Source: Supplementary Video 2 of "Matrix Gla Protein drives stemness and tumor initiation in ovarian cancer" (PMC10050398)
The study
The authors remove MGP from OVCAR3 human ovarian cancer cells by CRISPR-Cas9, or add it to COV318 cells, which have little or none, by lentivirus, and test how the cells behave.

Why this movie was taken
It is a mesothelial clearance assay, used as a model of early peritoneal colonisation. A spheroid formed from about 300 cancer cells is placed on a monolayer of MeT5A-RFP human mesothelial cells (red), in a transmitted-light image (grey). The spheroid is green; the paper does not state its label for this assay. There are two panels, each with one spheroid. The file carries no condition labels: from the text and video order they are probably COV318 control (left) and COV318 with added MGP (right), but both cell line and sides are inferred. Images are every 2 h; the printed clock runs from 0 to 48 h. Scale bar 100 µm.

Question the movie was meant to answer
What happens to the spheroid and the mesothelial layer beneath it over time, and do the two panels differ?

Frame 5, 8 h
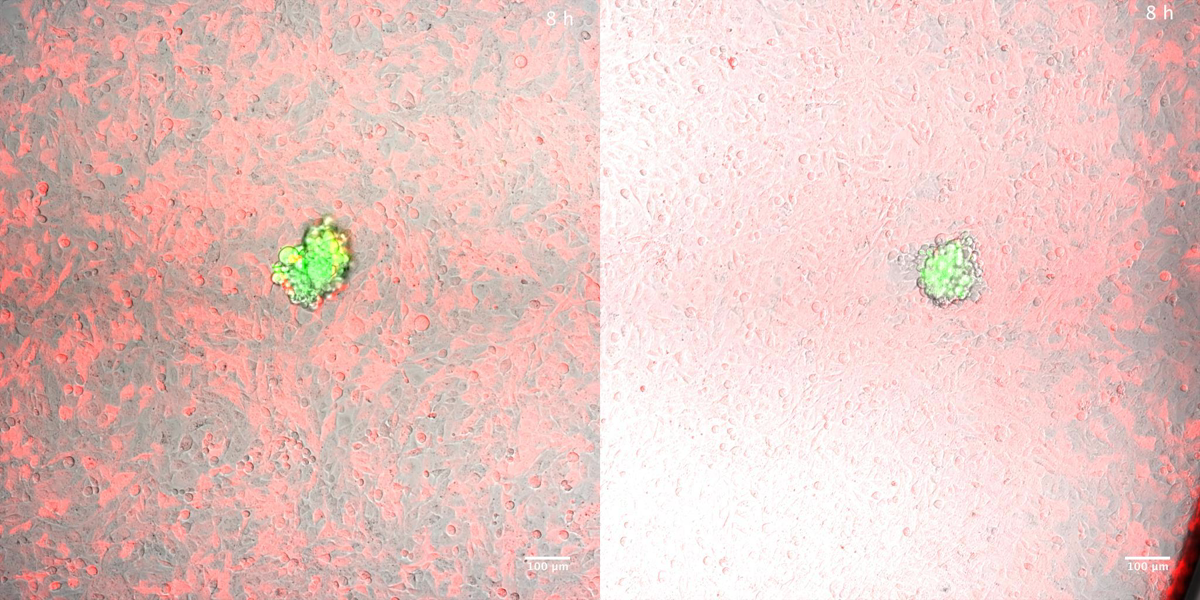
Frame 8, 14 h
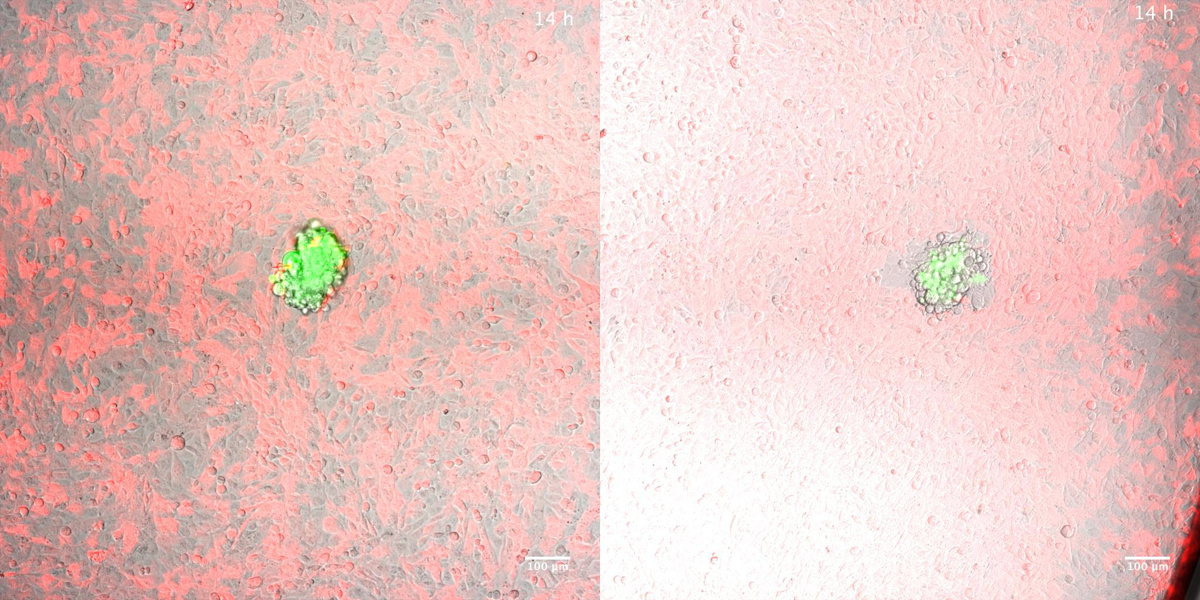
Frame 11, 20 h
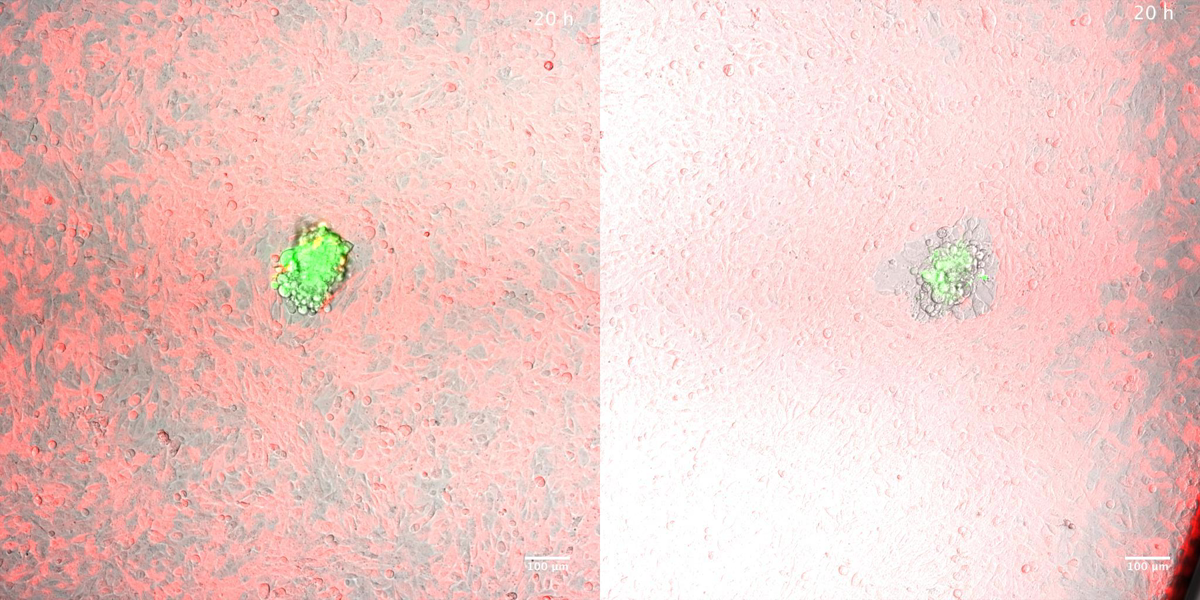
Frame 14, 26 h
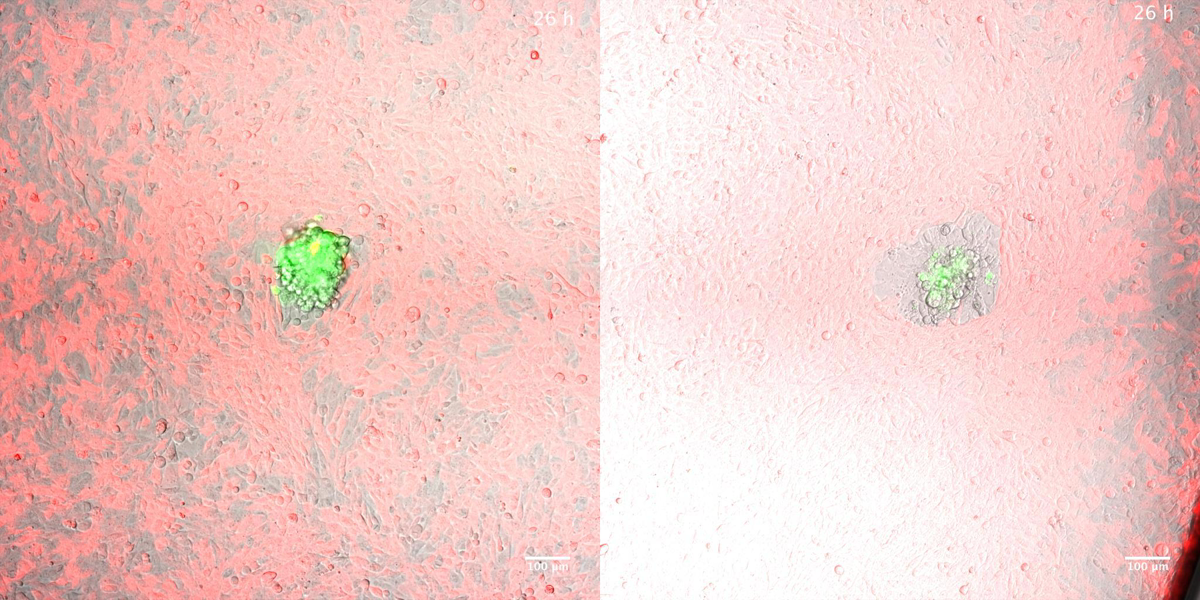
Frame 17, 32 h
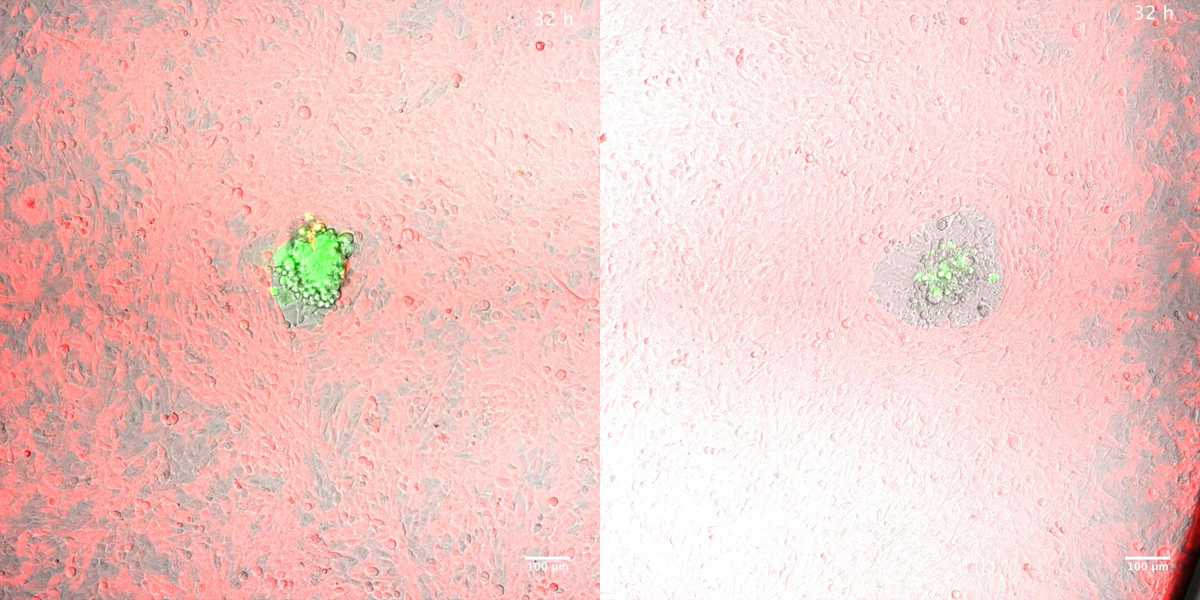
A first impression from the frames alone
The cells that spread and hold ground carry little or no cancer-cell label, from the first hours and in both panels. Seen: the right spheroid's fringe is already largely unlabelled at 6-8 h, while its core is still bright. Most flat cells in the later clearing also lack visible label, and most paving-stone cells in the left wedge do too, although the left mound stays bright. Inference: the early onset argues against gradual dilution by division as the main cause. Either a label-poor subpopulation spreads preferentially, or cells lose visible signal when they flatten. A third option is that some of the cells are RFP-negative MeT5A cells, which would change the meaning of the cleared area. A few flat or frontier cells do keep label, so thinness alone may not explain the absence.

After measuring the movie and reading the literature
Spread cancer cells look unlabelled, partly from display
Cancer cells that flatten out of one clump show no green in this movie, but those beside the other clump do carry faint green, so thin cells plus a display that cuts off dim signal may explain the difference, which only the raw images could prove.

The decisive test, per-cell intensity in raw images, could not be run: only compressed, rescaled overlays exist here, with one spheroid per panel.

When an ovarian cancer spheroid lands on mesothelium, cells leave the clump, flatten, and occupy ground from which mesothelial cells withdraw. The first reader noted that these spreading cells look grey in both panels from the first hours.

For the right panel this is true as displayed. Grey rim cells appear by 6-8 h. Across six times, only 1 of 213 tile readings on smooth flat ground rises above background, while the textured pile is clearly green. A few frontier cells keep label.

For the left wedge it is wrong. Tiles with green rise from 3 of 18 at 14 h to 16 of 18 at 48 h, against 1 of 279 and 0 of 90 outside. Light scattered from the mound does not explain this, since the opposite flank at equal distance stays near background. The signal is faint, about 6 units beside a mound of about 105. A single flattened layer beside a mound several cells deep should be faint, but thickness was not measured; this is inference.

The panels are displayed differently. Background green is about 6.5 on the left and 0.4 on the right, and the right mound lacks the glow that surrounds the left one. Faint signal like that in the left wedge could therefore be cut to black on the right.

Three results count against display and thinning as the whole story. The paper's separate green images of what appear to be the same spheroids have a visible background, yet much of the right outer zone is close to it, apart from faint lobes. Even spreading of the starting signal would give about 18 units, which should show unless signal is lost. Right visible green falls 79% from 2 to 48 h. Real label loss, or dimmer cells on the right, may contribute.

Bleaching is unlikely: left total green rises and one followed right frontier cell stays bright. Division is too slow, about 1.5-fold in 48 h. RFP-negative mesothelium is unlikely for most flat cells, since the hole grows continuously from the spheroid, but single cells are not excluded.

A label-poor population spreading first remains possible on the right only. The nearest paper opened describes KRT14-positive leader cells in this process, defined by marker and knockout. The source states no label for this assay, and the second movie has no green. The finding is of low interest: half of it fails, and the cause of the rest is untested.

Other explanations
(1) A label-poor subpopulation spreads first (about 15%). For: right flat ground dark by 14 h (0 of 13 tiles at frame 8), Fig 3C outer zone near background, uneven MGP staining in COV318-MGP. Against: left wedge 16 of 18 tiles labelled; label before spreading not measured. 
(2) Real label loss by leak or death of core cells (about 13%, possibly adding to the main cause). For: the 79% fall; granular core at 48 h. Against: one followed frontier cell keeps its brightness; clipping at both ends distorts totals. 
(3) Flat cells are RFP-negative MeT5A (about 5%). For: many RFP-negative gaps at 0 h. Against: a continuous RFP-free hole grows from the spheroid; left wedge green. Single cells not excluded; no lineage marker. 
(4) Dilution by division (under 2%): onset 6-8 h, and about 1.5-fold growth in 48 h (S2I read by eye). 
(5) Photobleaching (under 2%): left summed green rises 398,568 to 461,639 from frame 2 to 25.

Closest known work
Nearest opened: PMC6769856 (passages): KRT14-positive leader cells mediate mesothelial clearance by ovarian spheroids. Same: a subpopulation may lead. Differs: defined by protein marker and knockout, not low label. 
PMC10050398 (source, opened): same spheroids with separate green channel; label in flat cells not discussed. 
PMC11591840 (passages opened): clearance assay with nuclear mKate2 cancer cells and GFP mesothelium, the labelling that could settle this; no label-poor spreading cells in the passages read. 
PMC12110144 (not opened): endometriosis spheroids clear mesothelium. 
PMC5354777 (not opened): GFP-high and GFP-low ovarian cells sorted by a telomerase-promoter reporter. 
Left as new: only the untested possibility that low-label cells spread first; no established new biology.

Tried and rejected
First automatic flat-zone mask covered few pixels beside the mound and caught its glow; replaced by far-cell masks, fixed patches and tiles with outside controls. Scatter from the mound as the source of left wedge green rejected by the directional profile. Bleaching and division rejected as main causes. The Fig 3C merge was not accepted as proof. The movie 1 mask gave almost no near-zone pixels, so no compression control. Figures could not be measured in the sandbox. Searches on the vector marker and dye thinning gave nothing usable.

